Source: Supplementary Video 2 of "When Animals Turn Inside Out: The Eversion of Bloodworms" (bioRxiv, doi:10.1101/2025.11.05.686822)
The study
The authors combine anatomy, ultrasound, tissue stretching tests, filming and internal pressure recordings to study how the marine bloodworm Glycera dibranchiata turns its proboscis inside out.

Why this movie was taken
It is part of the anatomy work, showing the inside of a living worm with its proboscis everted. The worm lies in a narrow 3D-printed plastic holder; the methods say everted worms were imaged in ultrasound gel. It is a single greyscale panel with no dye or label: brightness is echo strength. The depth scale runs from 1 mm (top, nearest the probe) to 17 mm; the screen prints 20-46 MHz and "10 cm" (meaning not explained). The methods give 48 images per second and a probe moved along the worm at 0.5 mm/s, so scenery may shift because the probe moves. No elapsed-time clock is shown; the bottom bar counts frames out of 2024. The sagittal plane comes from the caption and is not printed on screen.

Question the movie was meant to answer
What does the inside of a living worm look like along its length when the proboscis is everted, and is any internal movement visible?

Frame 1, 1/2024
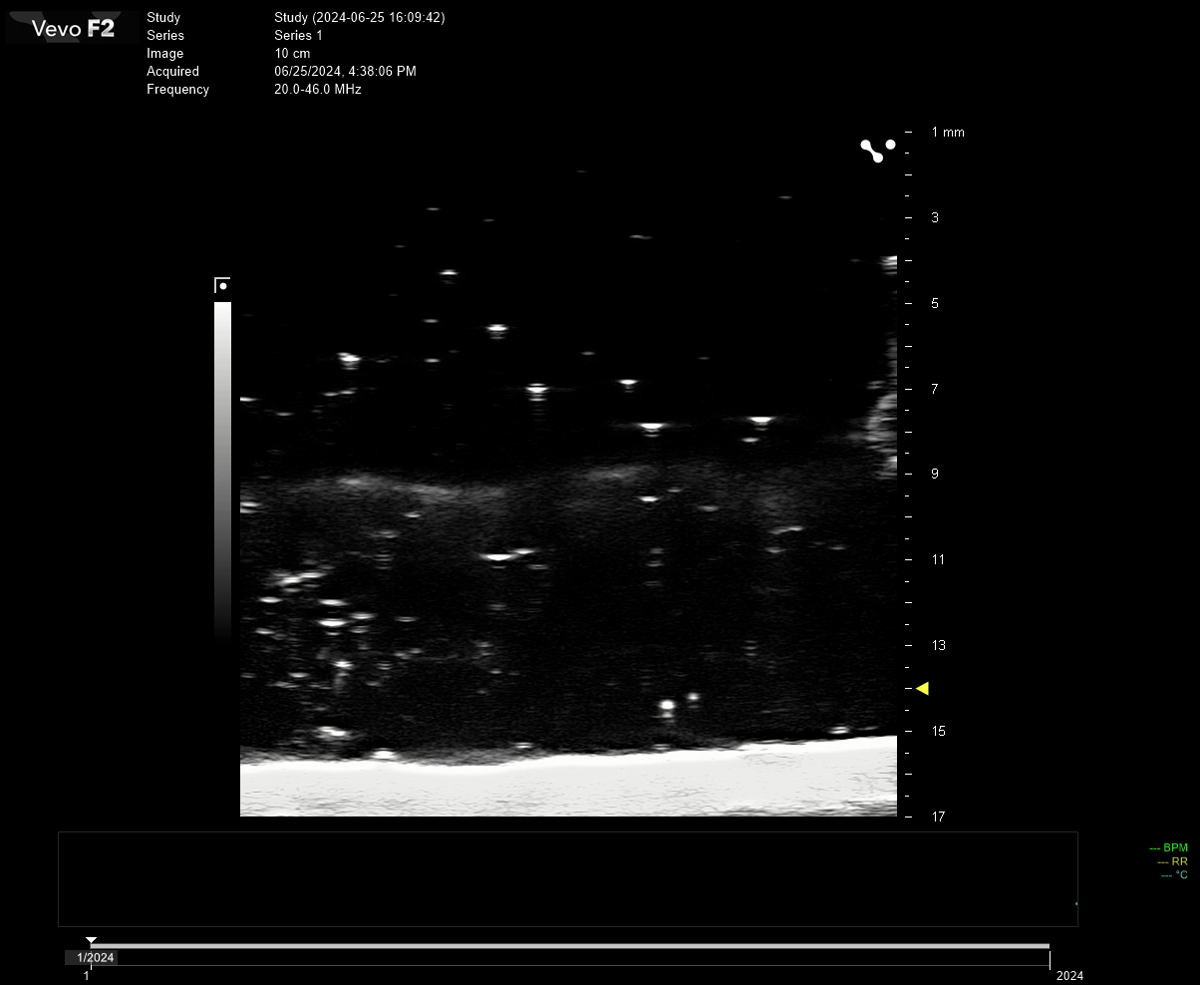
The bloodworm works as a muscular, fluid-filled tube. A body wall of circular and longitudinal muscle surrounds a spacious coelom that, in *Glycera*, is largely undivided by septa and carries haemoglobin-containing coelomocytes. The proboscis is an eversible pharynx armed with four venom-delivering jaws. From other work, body-wall contraction pressurises the coelomic fluid, which drives the pharynx out inside-out so that its lining becomes the outer surface and the jaws end up at the tip; muscle then helps pull it back in. Here eversion has already happened, so the scan probes how the wall, gut and coelom are arranged in that state, and whether fluid, cells or organs still move inside.

At this first position the worm's anatomy is not yet clearly in the plane. Most of the depth returns almost no echo, and the scattered bright points with short repeating tails are probably bubbles in the gel, not coelomocytes. The saturated layer below about 15 mm is probably the holder. The hazy band near 9 mm could be a gel boundary or a grazed tissue surface. The best candidate for the animal is the layered echo at one edge, about 4–9 mm deep, possibly the end of the worm or proboscis. One frame cannot show whether anything inside is moving.

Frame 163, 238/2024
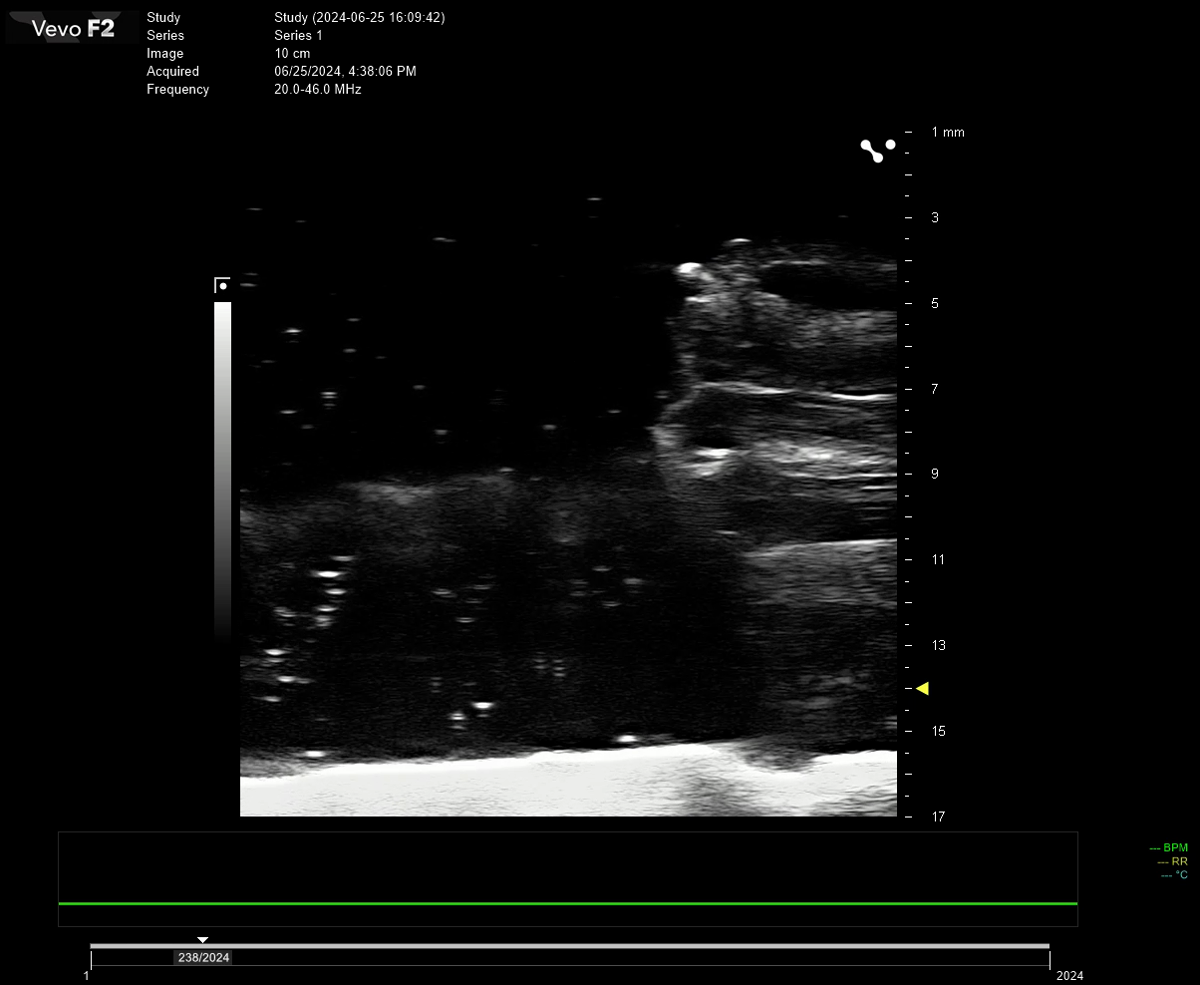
The bloodworm itself now enters the plane, confirming that the layered echo at the edge was the end of the animal, most likely the everted proboscis tip. Nothing is everting here: the blunt end and the gel bubbles shift by the same amount in the same direction after clock 159 or so, as expected if the probe travels along a still worm.

Behind the tip, dark spaces alternate with long echogenic sheets, the arrangement expected of a tube within a tube. The everted pharynx, its former lining now facing the gel, probably forms the outer wall. The echo-poor pocket near 4–5 mm is probably coelomic fluid, though uniform tissue can also echo weakly. The parallel sheets at 7 and 8.5–9 mm may be muscular walls around the inner canal. The interface near 10.5 mm could be the far body surface or the holder.

Bright echoes at the tip could be jaws, but bubbles or surface glare would look similar. No internal movement separates from the scan yet.

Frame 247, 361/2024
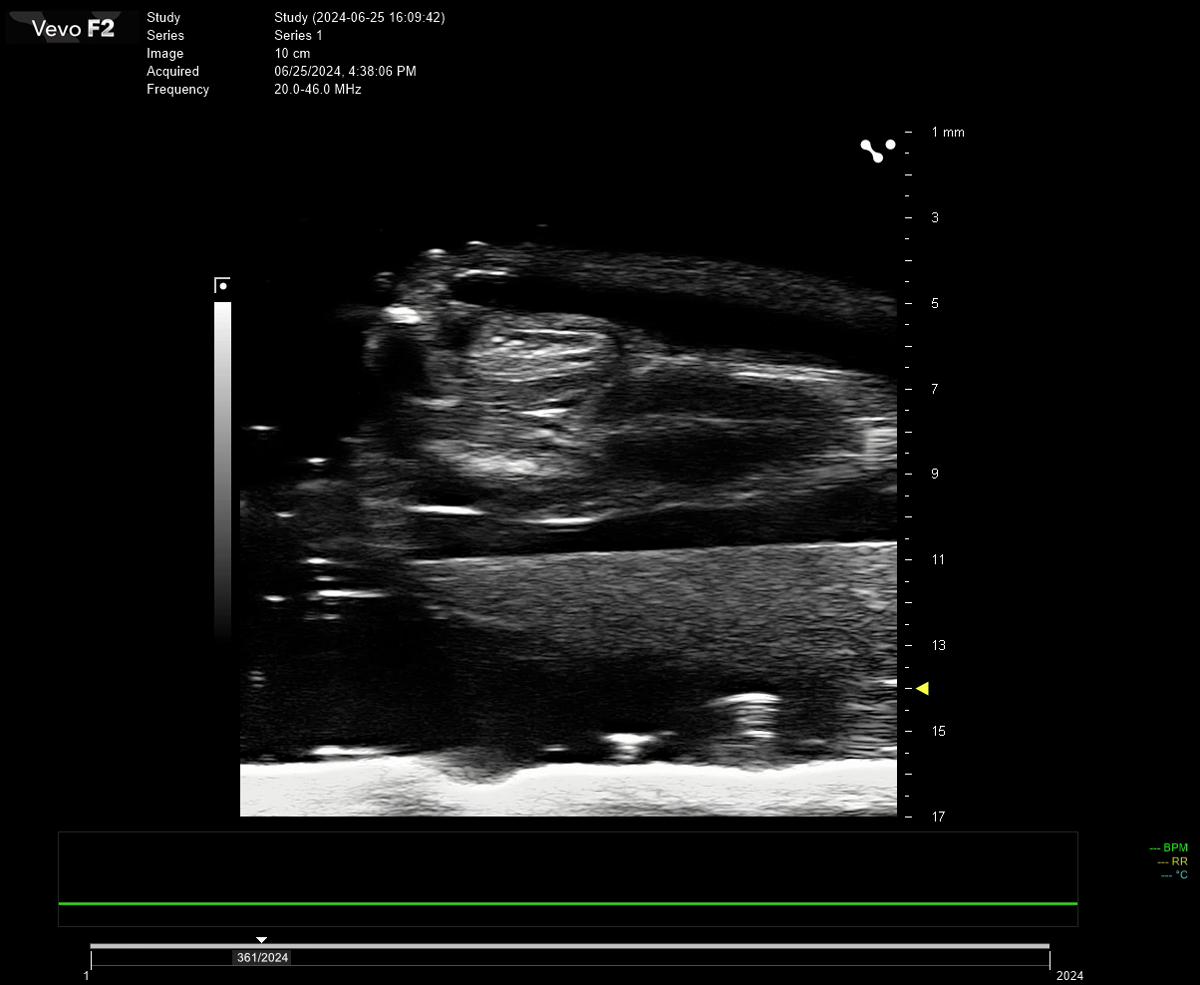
The everted proboscis now reads as a tube with an organ suspended inside it. The scan has moved back along a nearly still animal, since the blunt tip and the holder beneath it shift together. The near wall, about 1 mm thick, is the everted lining plus its muscle. The echo-poor pocket beneath it continues as a long channel, with another on the far side of the organ, which supports coelomic fluid that could transmit pressure to the tip.

The earlier "sheets around an inner canal" now look better explained as a compact striated mass just behind the tip, probably the jaw-bearing pharynx with its muscles and venom glands. Behind it, the darker tapering oval with a thin midline echo is probably more muscular pharynx around a collapsed lumen. The dark patch under the brightest tip echo would suit a shadow cast by a hard jaw, though a bubble could do the same.

The straight interface near 10.5–11 mm remains ambiguous between far body wall and holder. The mass changes outline as it enters, but a shifting plane explains that without contraction.

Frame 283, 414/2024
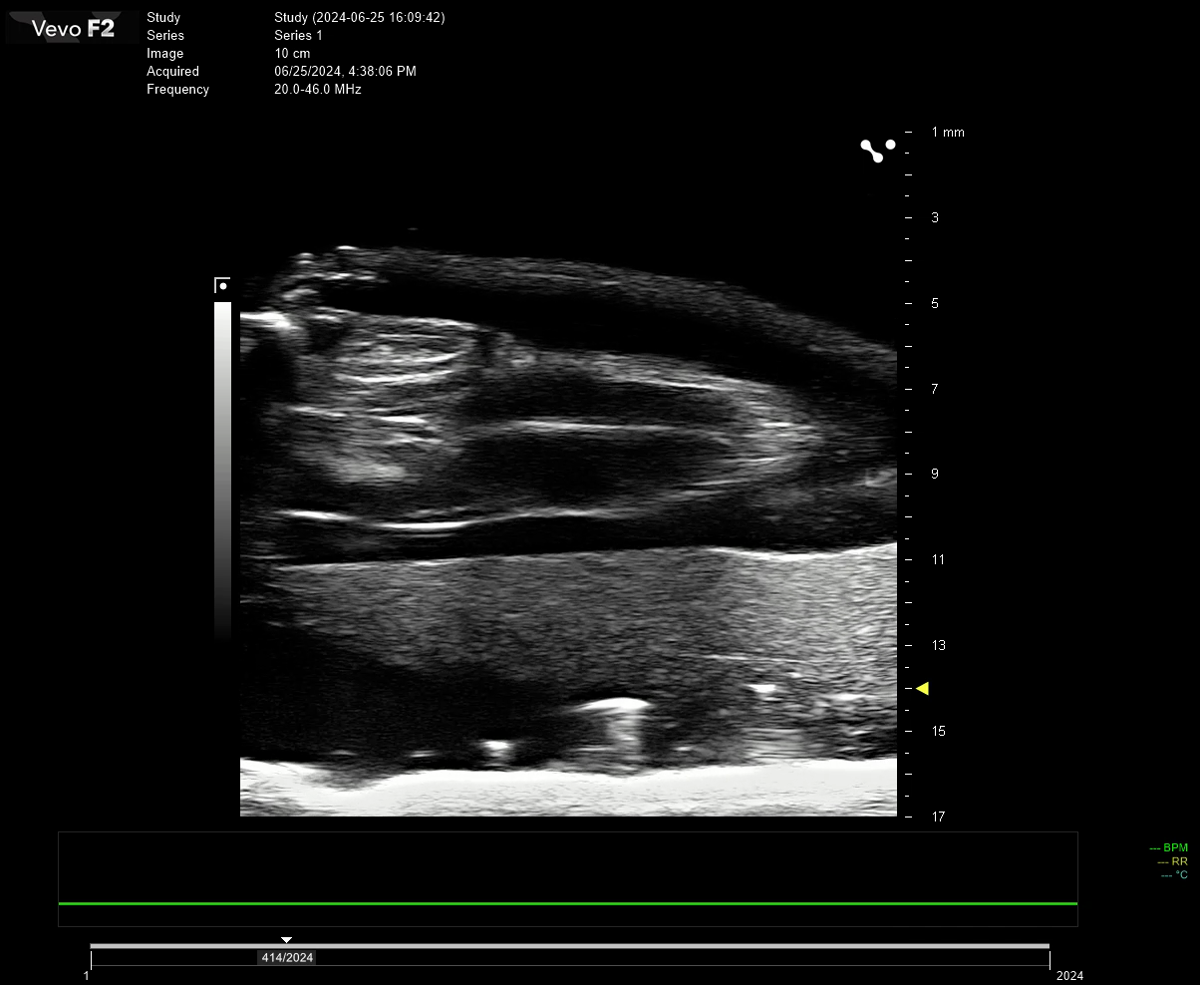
The everted proboscis now shows its internal organ as a complete, closed spindle. Behind the striated jaw-region mass, two echo-poor lobes flank a long midline echo, and their bright margins converge to a blunt rear end about 8 mm back. This supports the earlier reading of thick muscular pharynx around a collapsed lumen. The convergence is probably where that muscle narrows toward the gut or where retractor fibres attach; faint tissue behind it, near 9 mm, could be either.

The near wall slopes inward toward the body, but the dark channel beneath it runs on past the spindle's tip. That continuity fits a coelomic fluid path linking proboscis and trunk, although no flowing particles are visible. The stronger echoes below 11 mm behind the spindle suggest that muscle there no longer absorbs the sound.

No contraction separates from the scan: tip, organ and holder all shift together by about 3 mm. The midline brightens and straightens, but a plane crossing the lumen more squarely would do the same.

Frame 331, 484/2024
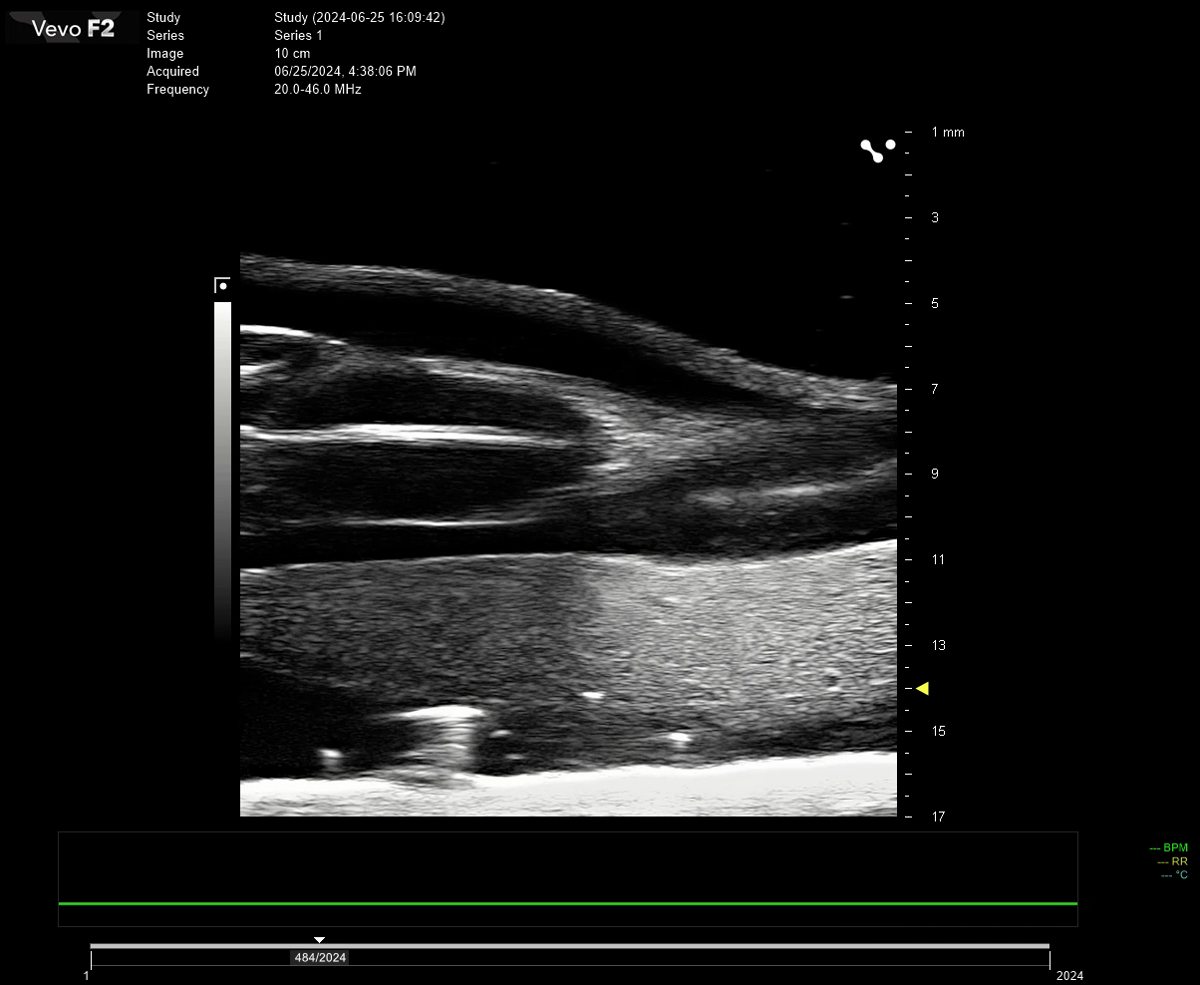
The proboscis now shows its neck: the swollen everted front narrows behind the pharyngeal spindle, whose bright margins merge into a cord of tissue running back toward the trunk. The near wall drops from about 4 to 7 mm deep and meets this tissue, so the dark channel between them tapers almost shut. That corrects the earlier suggestion of a broad near-side fluid path; any coelomic route to the trunk here must be narrow, on the far side, or outside this plane. The cord is probably retractor muscle, gut, or both, and the brighter strip within its deeper part, near 9–9.5 mm, could be gut wall.

The spindle's midline now resolves into paired bright lines, as two apposed linings of a collapsed lumen would look, although a better-centred plane may have revealed them. Its lobes neither shorten nor thicken visibly. Animal and holder shift together by about 4 mm, so the large structures are being scanned rather than moving. The speckle just below 11 mm behind the spindle holds its pattern less well than the equally bright speckle near its floor, a first hint that scatterers there may be moving in fluid.

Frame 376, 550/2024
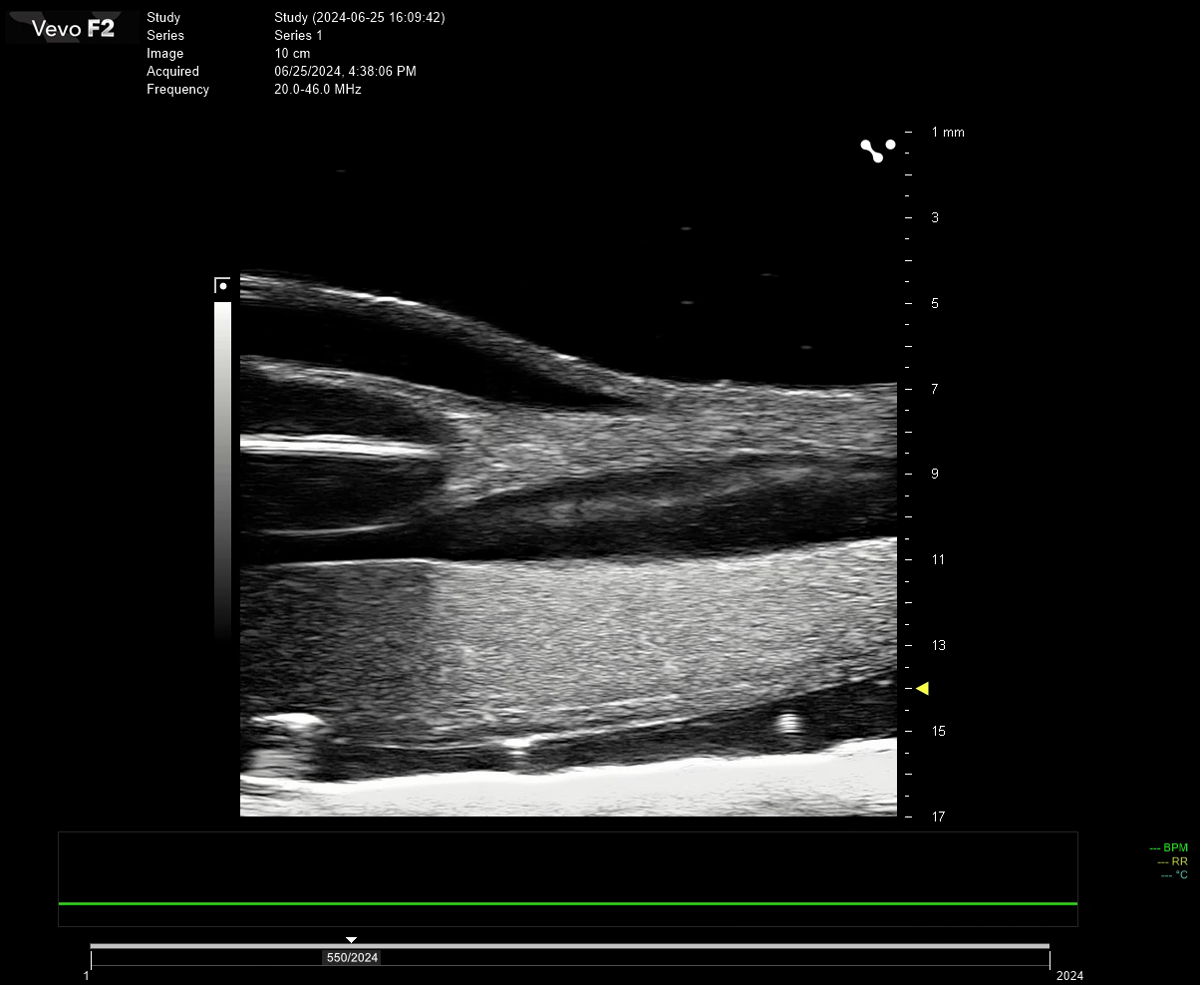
Behind the proboscis neck, the worm packs its tissues against the near wall and seems to keep its fluid space open on the far side. The near channel closes to a sharp wedge where the wall meets the cord behind the pharynx, forming an echogenic band about 7–8.5 mm deep. The dark far-side space runs on toward the trunk, supporting that as the coelomic route. A faint strip within it could be gut; the bright paired midline stops at the spindle's rear, so any lumen beyond is collapsed or out of plane.

The earlier doubt about the 11 mm interface now leans away from the holder: the layer below it ends at thin curved lines, probably the far body wall, with a separate gap above the holder. Its even speckle and nearly level top suggest settled coelomocytes.

Movement within the layer supports this. Spindle, gel specks and bubbles all shift together by nearly 4 mm, but the top millimetre of speckle rearranges from image to image while the layer's floor keeps its pattern, as mobile cells over packed ones would do; muscle should not. Echoes in the dark space above reshuffle too, though they are faint enough for noise to contribute. No contraction or net flow direction is visible.

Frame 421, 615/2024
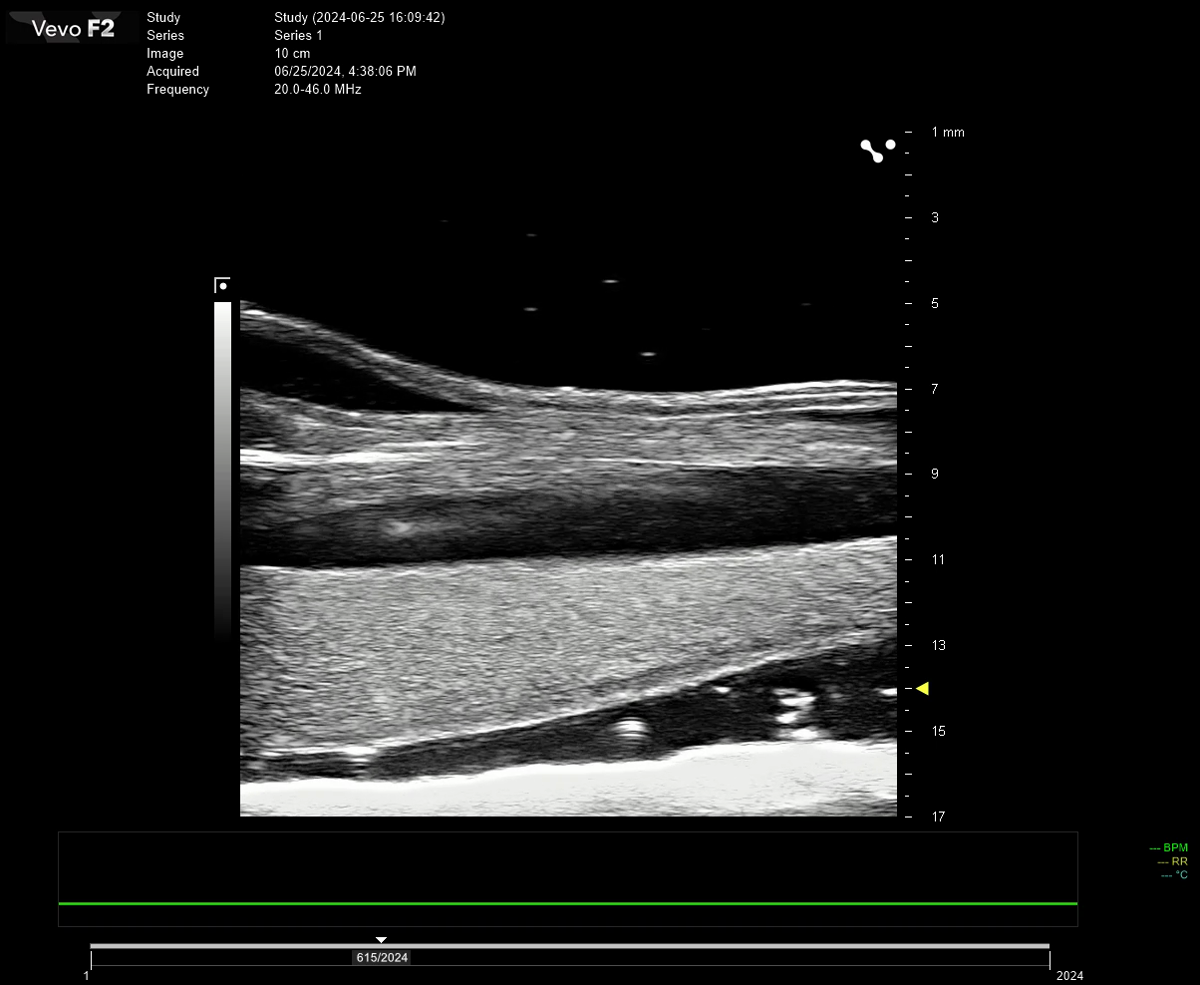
The worm's collapsed gut probably continues through the proboscis neck toward the trunk. The bright paired midline now extends about 4 mm past the spindle's rear, thinning inside the cord, and a finer line carries on beyond. That corrects my earlier note that it stops there: the plane had probably missed it, though connective tissue between muscle bundles could look similar. The near wall also resolves into parallel echogenic layers with a dark slit beneath, perhaps muscle layers and a reopening coelomic space.

The far-side echogenic layer thins from about 4.5 to 2.5 mm toward the trunk, while the thin wall beneath it curves upward. Its uniform speckle and nearly flat top favour pooled coelomocytes over a muscle layer far thicker than the near wall.

The speckle's behaviour strengthens that. The layer's top millimetre scrambles between successive images, although it is as bright as the floor, which keeps its pattern. Cells drifting over a packed sediment would explain both; the speckle shows no net direction.

A bright spot in the far channel emerges, yet travels with the wedge, wall and bubbles, about 3.6 mm, so it is probably fixed tissue. No contraction is visible.

